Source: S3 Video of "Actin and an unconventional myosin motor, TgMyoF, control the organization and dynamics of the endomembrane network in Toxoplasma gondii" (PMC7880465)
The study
The authors fluorescently label organelles of the secretory pathway in the intracellular parasite Toxoplasma gondii, film them live inside human fibroblasts, and test what the cytoskeleton and an unconventional myosin motor, TgMyoF, do there.

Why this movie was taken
It compares parasites with and without TgMyoF. In the TgMyoF-AID line, the motor carries a degron tag, so adding the auxin IAA depletes it. Left: ethanol (control). Right: IAA. Both were treated for 18 h before imaging. The grey signal is EmGFP-Rab6, a small GTPase that labels a membrane compartment and small vesicles in the parasite; nothing else is labelled. A related figure shows vacuoles holding two parasites each, probably the case here too. Widefield live imaging, 100x objective, 37 °C, 10 frames per second (0.1 s apart); playback 60 frames per second. The file has 294 frames; no clock is printed. Scale bar 5 µm.

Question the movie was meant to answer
Does depleting TgMyoF change the arrangement or the movement of the Rab6-labelled compartment and vesicles, and if so how?

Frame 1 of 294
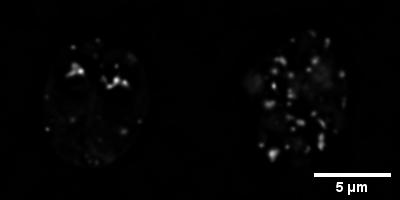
Each *Toxoplasma* parasite is a highly polarised secretory cell. Its single Golgi normally sits just apical to the nucleus and passes cargo to post-Golgi compartments and vesicles bound for the apical organelles, the dense granules and the surface. Rab6 marks membrane at or near the Golgi, plus small carriers. In other work, dense granules need TgMyoF and actin to move (PMC13120683), and the motor is also needed for apicoplast inheritance (PMC10653800), so the test here is whether it also positions and moves Rab6 membranes.

In the control vacuole, two parasites lie side by side, and each holds most of its Rab6 in one compact, lobed cluster about 1 µm or slightly more across. The unlabelled zone below each cluster is probably the nucleus, which would put the apical ends at the top. About a dozen dim puncta, likely vesicles, lie apart from the clusters: some near the apical ends, some at the parasite periphery and some gathered at the base.

After 18 h of TgMyoF depletion, the Rab6 compartment has lost this order: some two dozen separate puncta and short, elongated pieces fill the vacuole from end to end, with no dominant cluster. The compartment may have fragmented, or its pieces may no longer be held together; excess vesicles could add to the count. A still frame cannot show whether the pieces move.

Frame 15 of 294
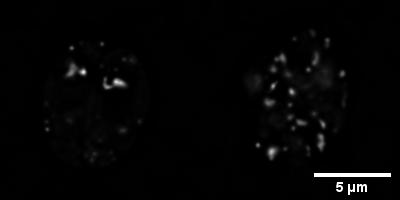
Over these 1.4 s the control Rab6 compartment stays in place but keeps remodelling, as a flexible network of membrane lobes or tubules would. In one parasite, a lobe draws away from the rest of the cluster until only a faint bridge, or none, remains. In its neighbour, the central lobe briefly extends apically, then joins the lobe beside it into one bar, while the opposite arm curls into a hook. These could be true fission and fusion, or connected lobes swinging apart and together. Faint puncta near the clusters shift or come and go, so carriers may be moving there, but none can be followed through a clear long run.

Without TgMyoF, the scattered pieces mostly keep their positions. A few drift by about 0.2 µm, one elongates, and two neighbouring puncta become a single spot. Their membranes can therefore still deform, but nothing gathers them back into a cluster. The interval is too short to judge whether directed transport is lost.

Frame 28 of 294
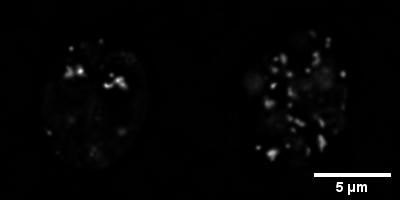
In the control parasites, the Rab6 compartment may be exchanging membrane between its lobes and shedding a carrier, all within 1.3 s and without leaving its place. In one parasite, the tip of the hooked arm separates as a small punctum, shifts about 0.3 µm and stays just apical to the cluster. The shortened arm, meanwhile, bridges to the main lobe. The persistent gap suggests fission, although a tubule too thin to see could still link them. In its neighbour, a faint strand rises from one lobe, arches toward the bright one and is gone by the end, perhaps absorbed. Peripheral puncta make short shifts, some back and forth, or vanish, possibly out of focus, so long-range transport remains unproven.

Without TgMyoF, individual pieces stretch, bend or split into two lobes, but nearly all stay in place. Membrane deformation therefore continues without the motor; what is missing is the single central compartment.

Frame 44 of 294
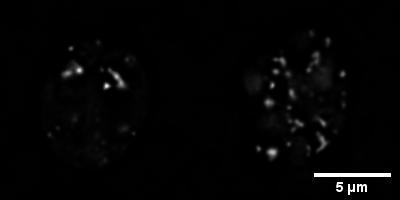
The control Rab6 compartment is extending and withdrawing tubules, as dynamic Golgi-associated membrane can. In one parasite, the main lobe stretches apically and seems to meet the punctum that had separated earlier, then straightens into a beaded tubule about 1.6 µm long. A fainter punctum lies beyond its tip, either left behind or newly released. This contact weakens my earlier fission reading: the punctum may have stayed tethered, or separated and fused back. The hooked arm loses its bridge to the main lobe and rounds up, but stays close by. In the neighbour, the bright lobe sends out a strand of about 0.7 µm that leans toward the other lobe, then fades within about a second, by retraction or loss of focus.

Without TgMyoF, the scattered pieces still deform: one near the basal end bends into a crescent, and some adjacent puncta join or blur together. Nearly all remain in place, so tubulation need not depend on the motor, whereas keeping the membranes clustered probably does.

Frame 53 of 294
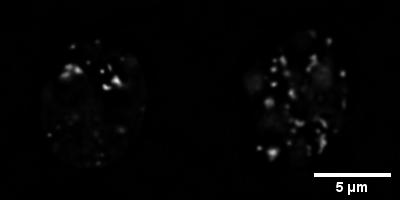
The control parasites now show both halves of carrier traffic: membrane apparently leaving the Rab6 compartment, and a vesicle making a sustained run. In one parasite, the beaded tubule narrows near its apical tip within about 0.3 s. By 0.5 s the tip is a separate punctum beside the earlier one, while the rest has drawn back into a compact lobe. Tubule fission is probable, though a thin tether could still link them. The rounded arm stretches back toward this lobe, and in the neighbour the faint strand between the lobes condenses into a third lobe.

Along that first parasite's side, a dim punctum travels about 1.7 µm toward the presumed apical end in 0.9 s, moving fastest in the first half. Such a one-way run is more than diffusion would readily give and suggests motor-driven transport, probably along actin, supplying the long run missing from earlier notes.

Without TgMyoF, pieces split, join and bend, but nearly all stay in place and no comparable run appears.

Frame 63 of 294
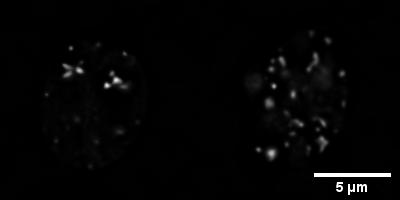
The control Rab6 compartment now appears to recapture membrane it seemed to release. In one parasite, the two puncta apical to the main lobe dim, and at least one draws back against it. Within 0.5 s they are replaced by a short apical extension, which then rounds into a single bud still touching the lobe. Fission followed by fusion fits, but so does a tubule too thin to see retracting, which weakens my last note's case for complete fission. The lobe's opposite end fades and spreads into a dim side lobe, perhaps tilting out of focus. In the neighbour, the three lobes open into a V of two slender arms beside a rounder lobe, while a faint punctum drifts about 0.4 µm toward them, possibly an incoming carrier.

A punctum near the first parasite's apical side moves roughly 0.4 µm farther apically, but no long run occurs.

Without TgMyoF, one basal piece contracts into a branched shape and another straightens, yet nearly all stay put. With no long control run here either, this second says little about transport.

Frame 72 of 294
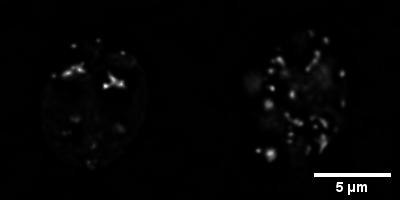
The control Rab6 compartment is consolidating its lobes and then sending out a new tubule, so its compact form seems to be actively remodelled rather than fixed. In the parasite with the apical bud, the bud fades over about 0.6 s while the dim side lobe brightens and joins the main lobe as a single bar. By 0.8 s a thin apical extension reappears, reaching roughly 0.5 µm by the end; probably a tubule withdrew and regrew, though tilting through focus could mimic both steps.

In the neighbour, one arm of the V shortens and disappears as the other bridges to the round lobe, forming a bent bar. The faint punctum hovering beside that lobe finally touches it, perhaps docking. In the same parasite's basal half, a dim punctum leaves the outer margin and moves about 0.6 µm apically and inward in 0.7 s, drawing up beside a fainter one. A motor could carry it on a track that leaves the cell edge, though the run is short.

Without TgMyoF, pieces bend and a few neighbours draw together by 0.2–0.3 µm, but the scattered arrangement persists and no comparable run appears.

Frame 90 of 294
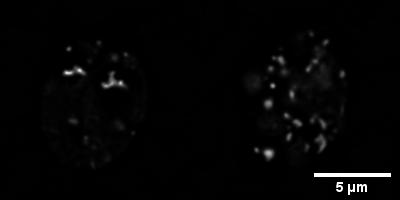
The control Rab6 compartment behaves like a flexible tubular network that can take membrane back in. In the parasite that had just extended a tubule, the tubule thins over about 0.9 s and curls toward the arm beside it. By 1.2 s the two enclose a loop roughly 0.7 µm across, which opens again by 1.8 s as the tubule points apically. This looks like brief contact or overlap rather than stable fusion.

In the neighbour, the punctum that had appeared beyond the bar reaches its end within 0.3 s and is indistinct by 0.6 s, as the one docked opposite also disappears. Both have probably been absorbed, so the first looks more like an arriving carrier than a released one, though loss of focus could hide either.

Without TgMyoF, a basal piece bends into a branched shape, two puncta merge, and an apical piece stretches into a beaded string before partly fading. The pieces still stay scattered. Neither vacuole shows a clear long run.

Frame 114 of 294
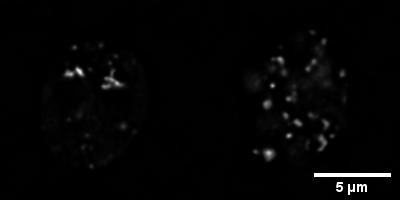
The control Rab6 compartment keeps reshaping its tubules, and one may be releasing small carriers. In the parasite with the three-armed cluster, the apical tubule beads at its tip, lengthens to about 0.8 µm by 0.8 s, then shortens and thickens by 1.2 s. By 1.6 s a dim punctum lies roughly 0.5 µm beyond the tip, and it stays nearby as the tubule's end hooks and thins. Release is possible, but the punctum could equally be a carrier arriving or coming into focus. In the last 0.4 s a side arm emerges at the tubule's base, suggesting that the network can branch or unfold quickly. In the neighbour, the bar opens into two lobes that pivot against each other but remain close, so links too thin to see may persist.

Along the first parasite's side, a dim punctum sets off apically in the last 0.5 s and covers about 0.6 µm in a straight line, so a directed run may be starting.

Without TgMyoF, a central piece bends and partly fades to a spot, while a basal one becomes a crooked strand. The pieces remain dispersed, strengthening the case that the motor matters for organising this membrane rather than for its local deformation, and none makes such a run.

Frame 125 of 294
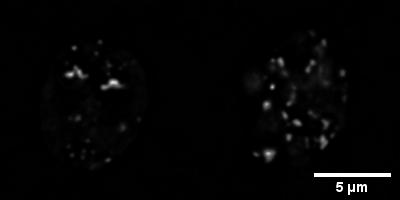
The control parasites show another sustained carrier run and the clearest sign so far of membrane leaving the Rab6 compartment. In the parasite with the apical tubule, the link at the tubule's base disappears by about 0.4 s. The distal piece stays roughly 1 µm from the body, changes shape and ends as faint specks, while the other arms fold into one bar with a rounded lobe. Persistent separation favours fission, though a very thin tether or defocus remains possible.

Along this parasite's side, the dim punctum that had just set off moves steadily about 1 µm farther toward the presumed apical end in 0.7 s, making about 1.5 µm in all, then slips back about 0.2 µm and stalls. That suggests motor-driven transport, then detachment or a pause. More puncta become visible basally, but their source is unclear.

Without TgMyoF, a central piece lengthens into a curved strand and a basal one compacts, yet the pieces stay scattered and none makes a comparable run. Repeated runs in the control alone make a transport defect more plausible, without proving it.

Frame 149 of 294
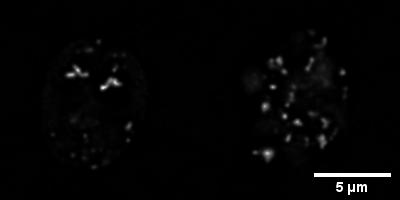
The neighbour in the control vacuole now moves a carrier that had hovered near its apical end since the first frame. The punctum holds still for about 0.7 s, then travels roughly 1 µm across the apex toward the other parasite in 0.8 s, dims and meets a fainter punctum. A long pause ended by a fast, one-way move suggests that it was tethered and then picked up by a motor or a moving actin filament.

At the first parasite's side, the stalled punctum slips about 0.4 µm basally and fades. Another appears about 1 µm nearer the base within 0.1 s, too far and too fast to be called the same vesicle, so a reversal is not established. This second one makes a short basal step of about 0.5 µm near the end, while a larger, brighter structure nearby creeps only about 0.4 µm.

The Rab6 compartment in this parasite bends from a bar into a chevron. A faint strand reaches about 1 µm apically from it by 1.2 s, then hooks and condenses into a short piece about 0.5 µm away by 2.4 s. This strand runs through the region of the specks left earlier, so my last note's fission case is weaker: a thin tether may have persisted, or a new tubule grew. The neighbour's three-armed cluster mostly flexes.

Without TgMyoF, a central piece compacts and re-extends as a beaded strand and an apical one hooks, but the pieces stay scattered and no comparable run appears.

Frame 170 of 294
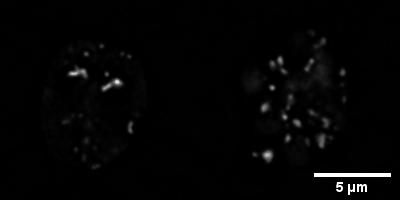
The control Rab6 compartment probably has released a carrier. The short piece apical to the chevron rounds into a punctum and slides about 0.6 µm across the parasite, while the chevron changes shape independently. The gap persists throughout these 2.1 s, which strengthens the case for fission, although a thin tether or a later return remains possible. In the chevron, signal gathers in one arm, which rounds into a bright lobe as the bend straightens, so membrane is probably flowing or folding toward that end. The neighbour briefly grows a fourth arm, then draws its spurs into a bent bar.

The larger structure at the first parasite's side stays put, rounds by 1 s, then extends into a curved tubule about 0.7 µm long. Rab6 membranes outside the main cluster can therefore tubulate too.

Without TgMyoF, a hooked apical piece straightens and a peripheral strand becomes two puncta, but nearly all pieces hold position. Neither vacuole shows a clear long run, so this interval adds little about transport.

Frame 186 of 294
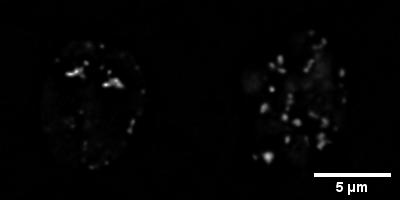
The control parasites move several carriers at once. In the neighbour's basal half, a dim punctum travels about 1.5 µm apically in 1.4 s on a nearly straight path through the cytoplasm, so runs are not confined to the cell edge. Two others go basally along opposite outer margins: the one near the chevron parasite's shoulder waits for about half a second, then covers roughly 0.9 µm, and a fainter one in the neighbour makes about 0.8 µm in 1.3 s. Such steady, one-way paths in both directions suggest motor-driven transport on differently oriented filaments.

Another punctum in the neighbour approaches the Rab6 compartment by about 0.7 µm within 1.1 s. By 1.4 s an arm of the compartment reaches out and bridges to it, then parts again 0.2 s later: probably brief docking of an incoming carrier, without visible fusion. The other parasite's released punctum stays separate, while its bright lobe opens into a folded arm within 0.5 s, so last note's brightening was probably folding rather than membrane flow. The side tubule beads, straightens and beads again without dividing.

Without TgMyoF, a basal piece branches, but the pieces hold position and no comparable run appears, strengthening the case for a transport defect.

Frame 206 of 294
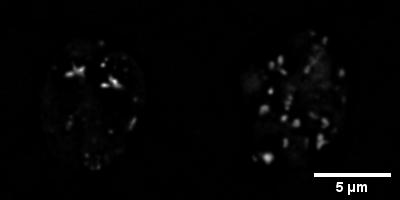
In the control parasites, Rab6 carriers meet one another and the main compartment, but contact does not reliably end in fusion. In the chevron parasite, the released punctum moves about 0.6 µm away from the cluster and joins a fainter punctum by 1.3 s, supporting true release. A small spot lies apart again by 2.0 s, so this could be brief docking, fusion then fission, or overlap. The chevron meanwhile opens into a round lobe and a tapering rod. In the neighbour, the incoming punctum bridges to an arm again at 0.3 s, parts by 0.7 s and touches once more before fading, so it may be tethered or only touching.

The carrier that had been moving basally along the chevron parasite's shoulder appears to turn off the margin at about 0.4 s and cross inward, roughly 1 µm in 0.7 s, to hover apical to the cluster. Farther down the same margin, another dim punctum travels basally about 0.8 µm in 1 s, half of it in the last 0.3 s, then stalls. A turn and such bursts fit a carrier changing tracks and engaging a motor intermittently.

Without TgMyoF, pieces bend and one basal punctum drifts about 0.25 µm, but no comparable run appears, again favouring a transport defect as well as lost clustering.

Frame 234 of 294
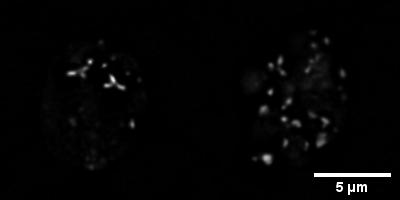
The control parasites send out two more apical runs, one of them starting from the membrane released earlier. In the chevron parasite, the released punctum stretches and divides at about 1.3 s. One half stays, while the other moves about 1 µm apically in 0.8 s and then fades, as a carrier split off and hauled away would; two vesicles that had only overlapped would look similar. The remaining half resolves into two and rejoins by the end. At this parasite's margin, the stalled dim punctum slips basally about 0.3 µm, then travels roughly 1.6 µm apically in 1.3 s before hovering. If it is the one that ran basally before, it probably switches between oppositely oriented tracks or motors.

In the neighbour, the Rab6 compartment separates into three pieces by 0.5 s and rejoins into a bar by 1.4 s, so visible gaps alone do not prove fission. One arm then extends apically, and by 2.8 s its shaft has thinned behind a bright terminal bead: perhaps a carrier forming, but still attached. The chevron parasite's lobe and rod join as a three-armed Y, while its side tubule shortens into a compact spot.

Without TgMyoF, a beaded strand condenses and two basal pieces briefly bridge, then part. The pieces stay scattered with no comparable run, further supporting loss of directed transport alongside lost clustering.

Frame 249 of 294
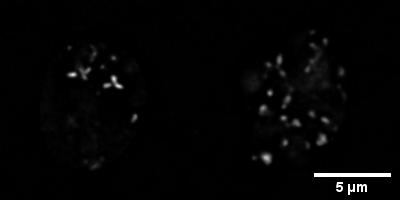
The control Rab6 compartment gives its clearest sequence yet of a tubule being drawn out and severed. In the neighbour, the terminal bead stretches apically, and the tubule lengthens from about 0.9 to 1.9 µm within 0.7 s, thinning as it goes. The link fails by about 1.3 s, leaving a curved distal piece roughly 0.5 µm away as the stump shortens. The expected bead-shaped carrier instead left as a tubular fragment. Such fast, one-way extension suggests pulling, perhaps by a motor, before fission, though a faint tether could persist. The bright lobe also detaches from the arms, but similar gaps have closed before.

In the other parasite, the released punctum resolves into two once more by 0.3 s. One stays, while the other moves about 0.5 µm apically and meets a third by about 0.9 s; they separate briefly, then merge or overlap by 1.3 s. The side structure creeps about 0.4 µm apically.

Without TgMyoF, a beaded apical strand extends to meet a neighbouring punctum, so short-range deformation persists, but the pieces remain scattered without a comparable run.

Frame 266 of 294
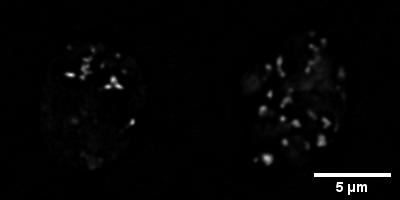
The control Rab6 compartment may be recapturing part of the membrane it just seemed to shed, so severing need not mean export. In the neighbour, the distal fragment divides by 0.6 s into a curved piece and a bead. The compartment's arms fold into a short bar, then stretch apically into a zigzag chain that nearly reaches the bead by 1.7 s as the bead shifts about 0.3 µm. A thin tether surviving the apparent cut would also explain this, weakening my last note's fission case. The bright lobe stays detached.

At the chevron parasite's side, a dim punctum moves apically about 0.4 µm in 0.3 s and hovers near the larger structure, which then shifts basally toward it. By 1.4 s the two are no longer distinct, probably through docking or fusion. The main cluster's Y loosens into three lobes.

Without TgMyoF, one basal piece folds into a hook, yet the pieces stay scattered. No long run occurs in either vacuole, so this interval says little about transport.

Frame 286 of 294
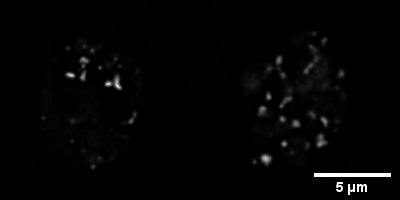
The control Rab6 compartment probably recaptures only part of the shed membrane, then breaks elsewhere. In the neighbour, the bead becomes indistinct from the zigzag's apical half by 0.3 s, supporting contact or fusion, while a gap opens between this half and the basal rod. The apical piece rounds up over about 1.4 s, then unfolds as a small spot appears in the gap, so a hidden tether or renewed link remains possible. The chevron parasite's apical lobe stretches and aligns with one arm into a bar.

At that parasite's side, a faint punctum lies apart from the larger structure at 0.3 s, then joins it as a beaded tubule about 0.8 µm long by 1.0 s. Last note's fusion was therefore probably incomplete, or only docking or overlap.

Without TgMyoF, a basal hook straightens and a central piece becomes a curved strand, but the pieces remain scattered. Neither vacuole shows a clear long run; across the movie, loss of clustering is firmer than loss of directed transport.

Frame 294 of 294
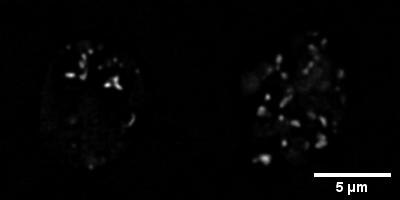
The control Rab6 compartment is still refolding as the movie ends, and its latest break looks partly reversible. In the neighbour, the apical arch unfolds by 0.3 s, takes in the small spot in the gap and becomes a two-beaded strand lying almost against the basal rod. A hidden tether or renewed contact explains this better than lasting fission, although a narrow gap remains. The chevron parasite's apical arm shortens into a knob leaning toward the adjacent lobe. Its beaded side tubule smooths into one curved strand, favouring fusion over docking.

Without TgMyoF, a basal piece bridges toward a small punctum, and others bend or elongate, but all stay scattered.

Neither vacuole shows a long run. Over the whole movie, the depleted vacuole has a dispersed Rab6 compartment whose pieces still deform, but move less: similarly bright spots shift about 0.07 µm in 1 s, against 0.16 µm in the control. Several directed runs of 1–2 µm occurred, all in the control. TgMyoF is therefore probably needed for carrier transport too, by carrying vesicles or by keeping actin moving, but one vacuole per condition cannot settle that.

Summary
Rab6 membranes in *Toxoplasma* appear to form a flexible tubular compartment near the Golgi that exchanges carriers with the rest of the cell. In the two control parasites this compartment stayed presumably apical to the nucleus for all 29.3 s, while its lobes bent, opened and rejoined within about a second; one loosened into several close pieces in the last 5 s. Tubules grew and sometimes separated. One stretched from 0.9 to 1.9 µm and appeared to break at about 23–25 s, but part of its membrane later seemed to rejoin. Faint puncta made directed runs at roughly 1–2 µm/s. Apical runs along the margin covered 2.2 µm at 4–5 s, 1.5 µm at 11–12 s and 1.6 µm at 21–22 s. Others ran through the cytoplasm: 1.1 µm at 6–7 s, 1.5 µm at 17–18 s, and 1 µm at 22–23 s by half of a released punctum. A long-still punctum crossed one apex at 13–14 s, and shorter basal runs followed both outer margins at 18–20 s, one then turning inward.

After TgMyoF depletion, the membranes were scattered as some two dozen pieces from the first frame to the last. They still bent, stretched and made contact. Over the whole movie they crept about 0.1–1.2 µm, neighbours on one flank moving together, which probably reflects slow cell or vacuole movement.

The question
The movie answers this partly. The change in arrangement is clear in this pair: for most of the movie the two largest bodies hold over 80% of the bright Rab6 signal in the control, but under a third in the depleted vacuole (frames 1, 63, 125, 234, 294). Dispersal was complete before filming, so its onset and mechanism are unseen; fragmentation, failed tethering and excess vesicles all remain possible. The change in movement is probable. Directed runs appeared only in the control (frames 42–54, 60–71, 109–121, 132–140, 170–197, 211–227), and spots of similar brightness shifted about 0.07 µm in 1 s after depletion against 0.16 µm in the control. Carriers as bright as most control runners should have stood out in the depleted vacuole, but the faintest could be hidden by its haze. Only one vacuole per condition is shown, so many tracked vacuoles are needed. An indirect effect of 18 h of depletion is also possible.

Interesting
1. The scattered pieces keep tubulating and branching. TgMyoF may position this membrane while other machinery, or thermal motion, shapes it. I am fairly sure of the deformation, not its cause. In another movie of the study the main Rab6 cluster overlaps syntaxin 6, found in other work at the Golgi–endosome interface (PMC3963449), while many outlying Rab6 spots do not. Co-labelling it after depletion, with ATP depletion, would show which pieces are main compartment and what drives them.

2. Control breaks often close again, as at 23–29 s, and one incoming carrier touched the compartment repeatedly at 18–19 s without clear fusion. Hidden tethers could persist, or shed membrane could be recaptured. I am sure the gaps close, but unsure they were fission. Photoactivating Rab6 in one lobe, combined with super-resolution imaging, would show whether separated pieces share membrane.

3. Runs go both apically and basally. Purified full-length TgMyoF moves on *Toxoplasma* actin at about 1.5 µm/s with runs near 1.1 µm (PMC13120683), close to the runs here, so it could carry vesicles; the same work proposes that it slides actin filaments, which could sweep vesicles along. In another movie of the study, comparable runs persist after oryzalin but none is clear after cytochalasin D, favouring actin over microtubules, again with one vacuole per treatment. My confidence is moderate for actin and low for carrying against sweeping, or for a single vesicle reversing, since dim puncta can be confused. Imaging an actin chromobody with Rab6 would test this.

